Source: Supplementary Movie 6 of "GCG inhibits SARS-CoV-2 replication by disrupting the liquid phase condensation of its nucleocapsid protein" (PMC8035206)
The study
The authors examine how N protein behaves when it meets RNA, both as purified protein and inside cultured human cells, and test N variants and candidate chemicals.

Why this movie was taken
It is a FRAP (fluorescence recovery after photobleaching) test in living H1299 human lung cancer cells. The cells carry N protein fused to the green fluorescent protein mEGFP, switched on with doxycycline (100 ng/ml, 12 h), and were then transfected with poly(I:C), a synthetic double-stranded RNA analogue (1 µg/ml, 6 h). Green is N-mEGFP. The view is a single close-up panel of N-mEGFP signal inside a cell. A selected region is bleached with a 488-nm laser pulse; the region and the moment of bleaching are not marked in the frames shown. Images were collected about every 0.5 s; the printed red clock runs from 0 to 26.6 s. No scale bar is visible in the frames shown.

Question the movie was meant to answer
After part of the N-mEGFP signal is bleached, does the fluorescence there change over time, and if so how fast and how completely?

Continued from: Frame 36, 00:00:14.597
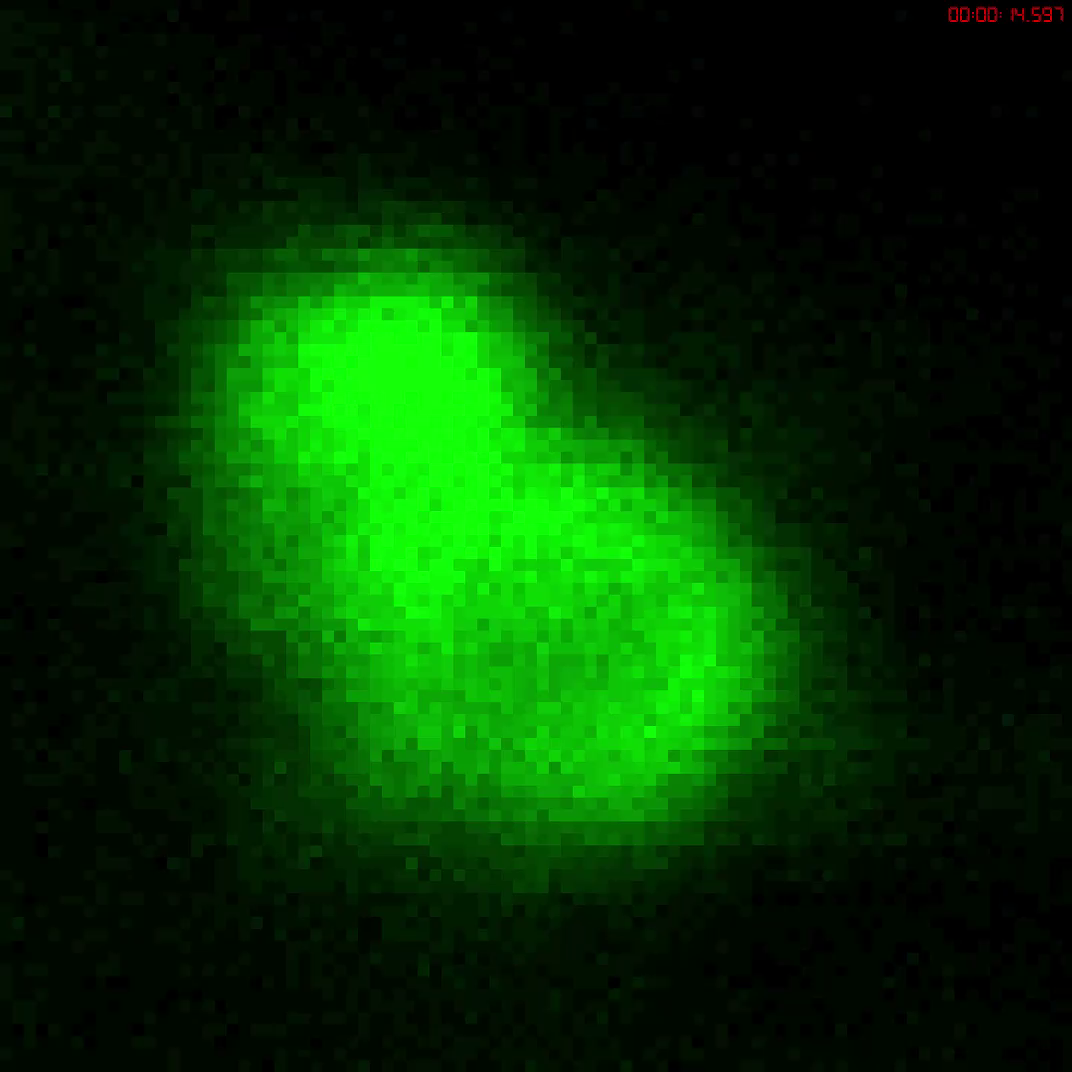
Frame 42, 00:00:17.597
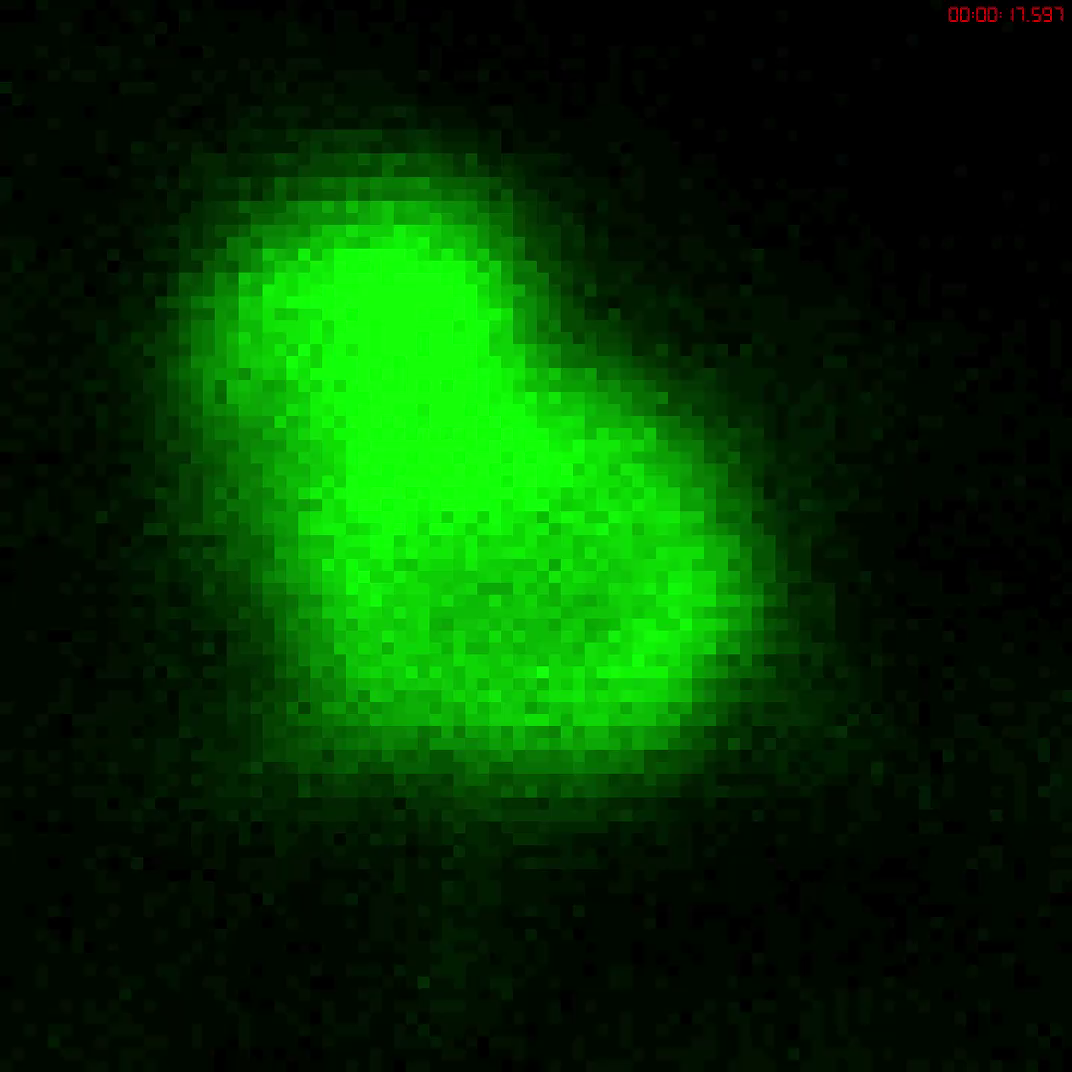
N-mEGFP continues to fill the bleached interior of the condensate, and the gap is now a smaller, shallow dip in the larger lobe. The smaller lobe and bridge have become one continuous saturated zone whose front reaches further into the larger lobe, and the lobe's flank beside the bridge has brightened too, so the dip is ringed by brighter N on nearly all sides. That shrinking from the edges inward fits N diffusing through the RNA-bound network by repeated release and rebinding, and the deep interior's small rise argues against its N being wholly locked in place.

The size of the gain is less trustworthy. Most of it comes after about 15.6 s, across both lobes, and then the whole body shifts while its margins sharpen, so a focus change probably contributes. Saturation also hides whether the smaller lobe is losing N as it supplies its neighbour. The notch persists, so molecular exchange continues without visible rounding of the condensate.

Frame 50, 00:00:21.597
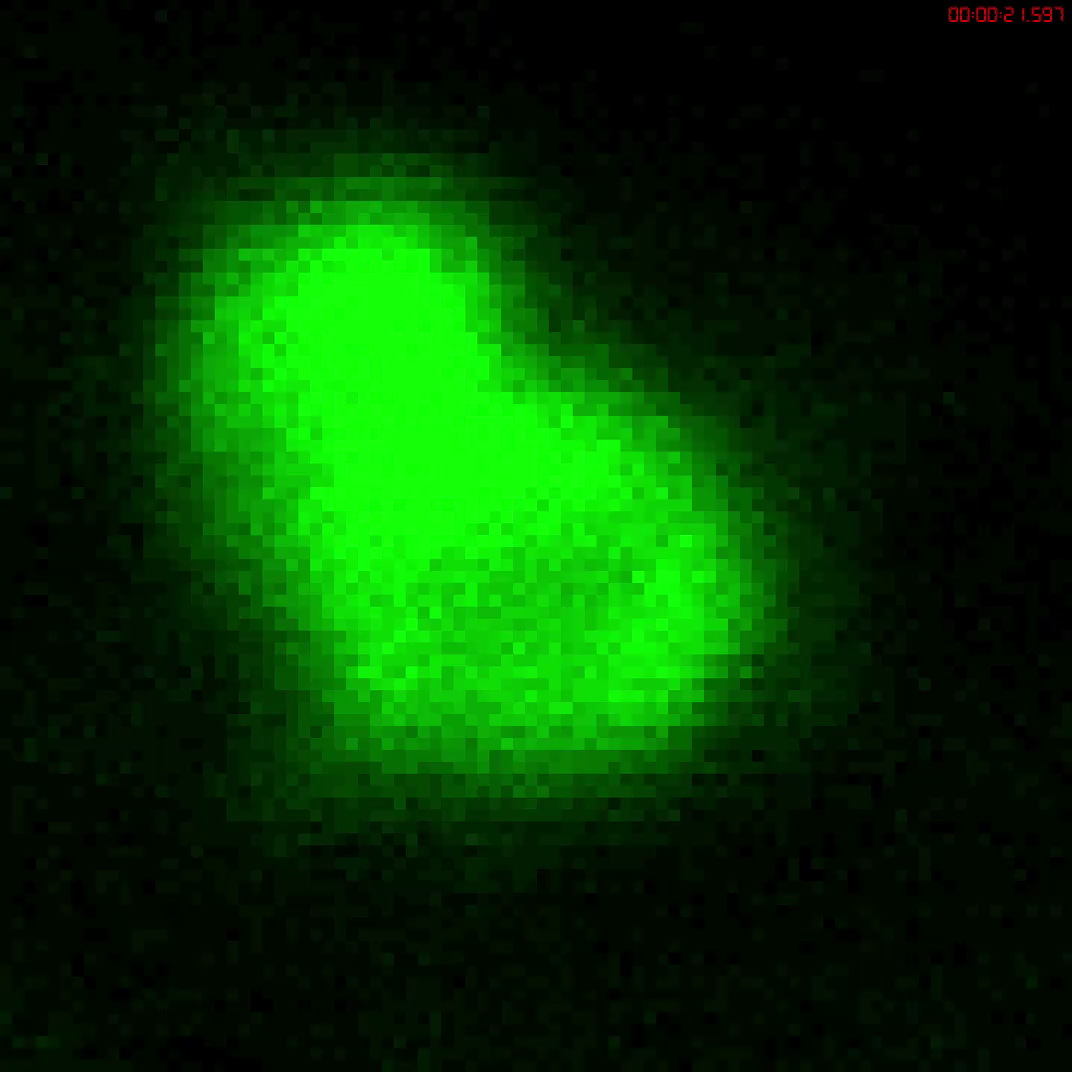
N-mEGFP exchange now adds little that is visible: the larger lobe's interior gains a little more until about 18 s and then holds nearly level, so net recovery has almost stopped. The dip inside the larger lobe is slightly shallower than at 17.6 s and bright N still surrounds it. Its depth varies by a few per cent between frames as the body drifts, probably through focus. The bright bridge spreads only a little further toward the larger lobe's outer flank.

Levelling off is expected when N exchanges between sites: as the difference in bright N between neighbouring regions falls, so does the net flow, even while molecules keep swapping. The remaining dip need not mean locked N. Bleaching removed fluorescent tags from much of the body, so the N that refills it is a mixture of bright and bleached molecules. The surrounding cytoplasm is faint, but it extends through a whole cell, so its total supply cannot be judged from this close-up. A slow, heavily RNA-bound fraction would leave the same dip, and display saturation prevents estimating the mobile fraction by eye.

The notch remains, so the lobes show no rounding.

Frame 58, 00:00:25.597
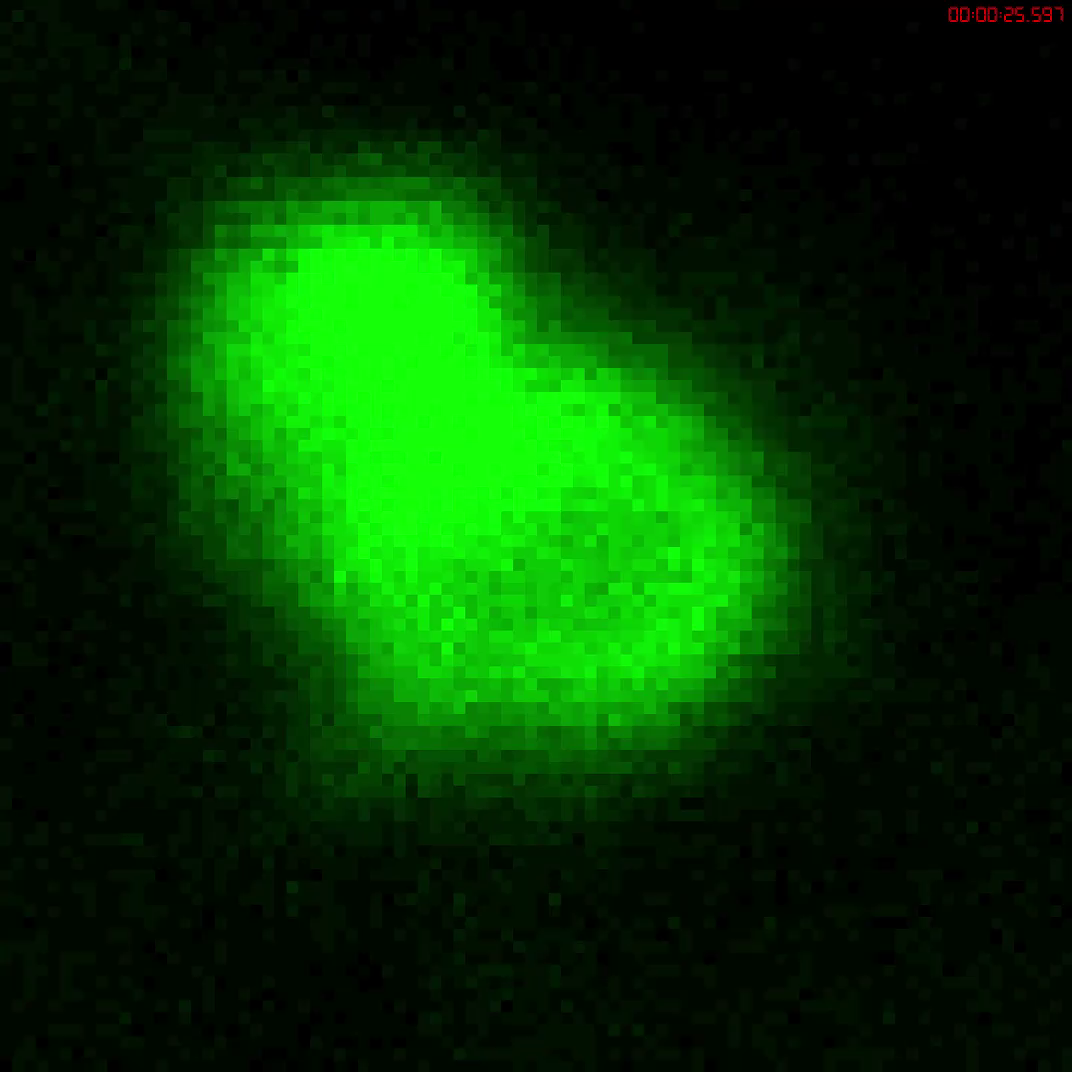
N-mEGFP shows no clear further net recovery in these 4 s, so the condensate is close to a plateau on this time scale. The shallow dip in the larger lobe persists, and both its depth and the brightness of the far rim vary between frames without a clear gain as the body shifts back and forth. The smaller lobe's core and bridge stay saturated, so slow exchange between N molecules could continue there unseen.

Taken together, the movie shows that bleached N regains much of its signal within about 20 s. The bridge and larger lobe rose almost together, the bridge only modestly ahead, and the smaller lobe also brightened. N therefore probably enters from more than one side, including from outside the imaged plane, besides diffusing within the condensate by releasing and rebinding RNA. The lasting dip could reflect lost tags, slow diffusion, a tightly bound fraction or an uneven start; only an unsaturated, drift-corrected curve could separate these.

The notch has survived throughout, but this does not show that the body is gel-like. In a companion movie from this study, two joined N condensates in a poly(I:C)-treated cell keep a neck for about 2 min and round up within the next minute. Exchange of single molecules can simply be much faster than a liquid body's change of shape.

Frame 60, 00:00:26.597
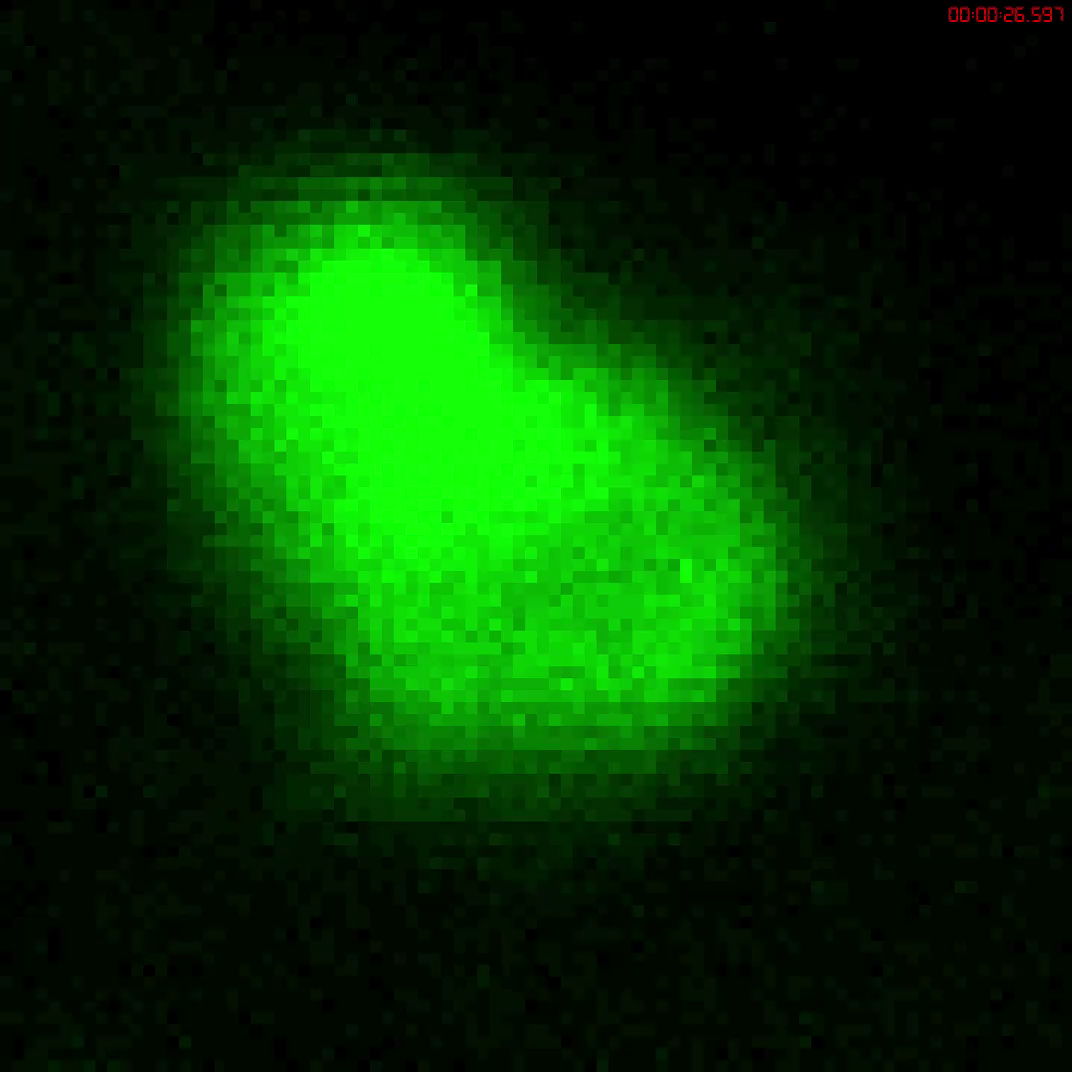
N-mEGFP shows no further recovery in this last second, which supports a plateau, or exchange too slow to see. The larger lobe's interior is still slightly dimmer than the bridge. In the final half second the body shifts again, and the larger lobe's interior, flank and far rim all fade by about 5%, while the smaller lobe's saturated core shrinks a little. N exchanging between lobes should dim one while brightening the other, so a joint fade fits a focus change better than real loss of N.

The movie therefore ends with substantial but uneven recovery: much of the N can probably exchange within seconds, while the true mobile fraction stays unmeasured because the starting signal was saturated. The surviving notch fits a liquid body that needs minutes to round up, a more gel-like one, or two condensates that merely touch or partly overlap in depth. Signal in the bridge does not settle this, because both lobes brightened along with it. Only longer imaging in three dimensions would show whether the lobes eventually fuse and round up.

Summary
SARS-CoV-2 N protein dimers bind RNA at several points, so N and RNA can crosslink into a condensate. Here N-mEGFP starts in one dense, two-lobed body with little N in the surrounding cytoplasm; poly(I:C) is the likely scaffold, but RNA is unlabelled. Bleaching is already visible at 0.14 s and continues to about 1 s. It takes most signal from the bridge and larger lobe, but the far rim and smaller lobe also lose some, while the body keeps its outline. Signal then returns at a steadily slowing rate: by 3.1 s it is clearly rising, by 10.6 s the gap is a shallow dip, and after about 18 to 19 s little is gained up to 26.6 s. The bridge and larger lobe rise almost together, the bridge modestly ahead, and the smaller lobe brightens too. N is therefore probably exchanging, by releasing and rebinding RNA, both within the condensate and with N outside the imaged plane. A return of mEGFP from a dark state may add to the earliest rise, and focus to the small fluctuations. The notch between the lobes persists.

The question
Yes, fluorescence returns within seconds, but incompletely. With the drift followed, the larger lobe's interior makes half of its eventual rise about 5 to 6 s after the bleach ends and levels off about 17 to 18 s after it. It regains at most about three quarters of its displayed loss. The true fraction is probably lower, because the starting level was saturated; no unbleached control is shown and the smaller lobe was bleached too, so the mobile fraction stays open. The time is close to other cells: N-GFP puncta in HEK293T cells recovered with a 6.3 s lifetime and a 60% mobile fraction (PMC8553124), and N-GFP in stressed HeLa cells regained 50% of its signal in 5 to 10 s (PMC7817956). Purified N with RNA can be far slower, about 12% in 2 min (PMC7820290).

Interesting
First, the whole body brightens, including the smaller lobe, which should dim if it only donated N. Fluorescent N probably arrives from the cytoplasm or from condensate above and below the plane. I am moderately sure: the rise is smooth and the margins stay about equally sharp, so focus is an unlikely main cause, but dark-state return remains possible. In the companion FRAP of a purified droplet, the centre regains only about 6% of its loss in the first 3 s, so such a return may be small, although laser settings could differ. Unsaturated three-dimensional imaging and fixed-cell bleaching would test this.

Second, the interior stays dimmer than the bridge throughout the time both can be read, by a nearly constant ratio. The dip may therefore be an uneven start rather than slowly exchanging N. Confidence is low because saturation hides the pre-bleach pattern; the same bleach at lower detector gain would show it.

Third, the notch survives 26 s while signal returns. That alone does not indicate a gel: in a companion movie of poly(I:C)-treated cells, two joined N condensates keep a neck for about 2 min before rounding up within the next minute. The lobes here may be fusing slowly, or only touching. Longer imaging with labelled poly(I:C) would separate these.

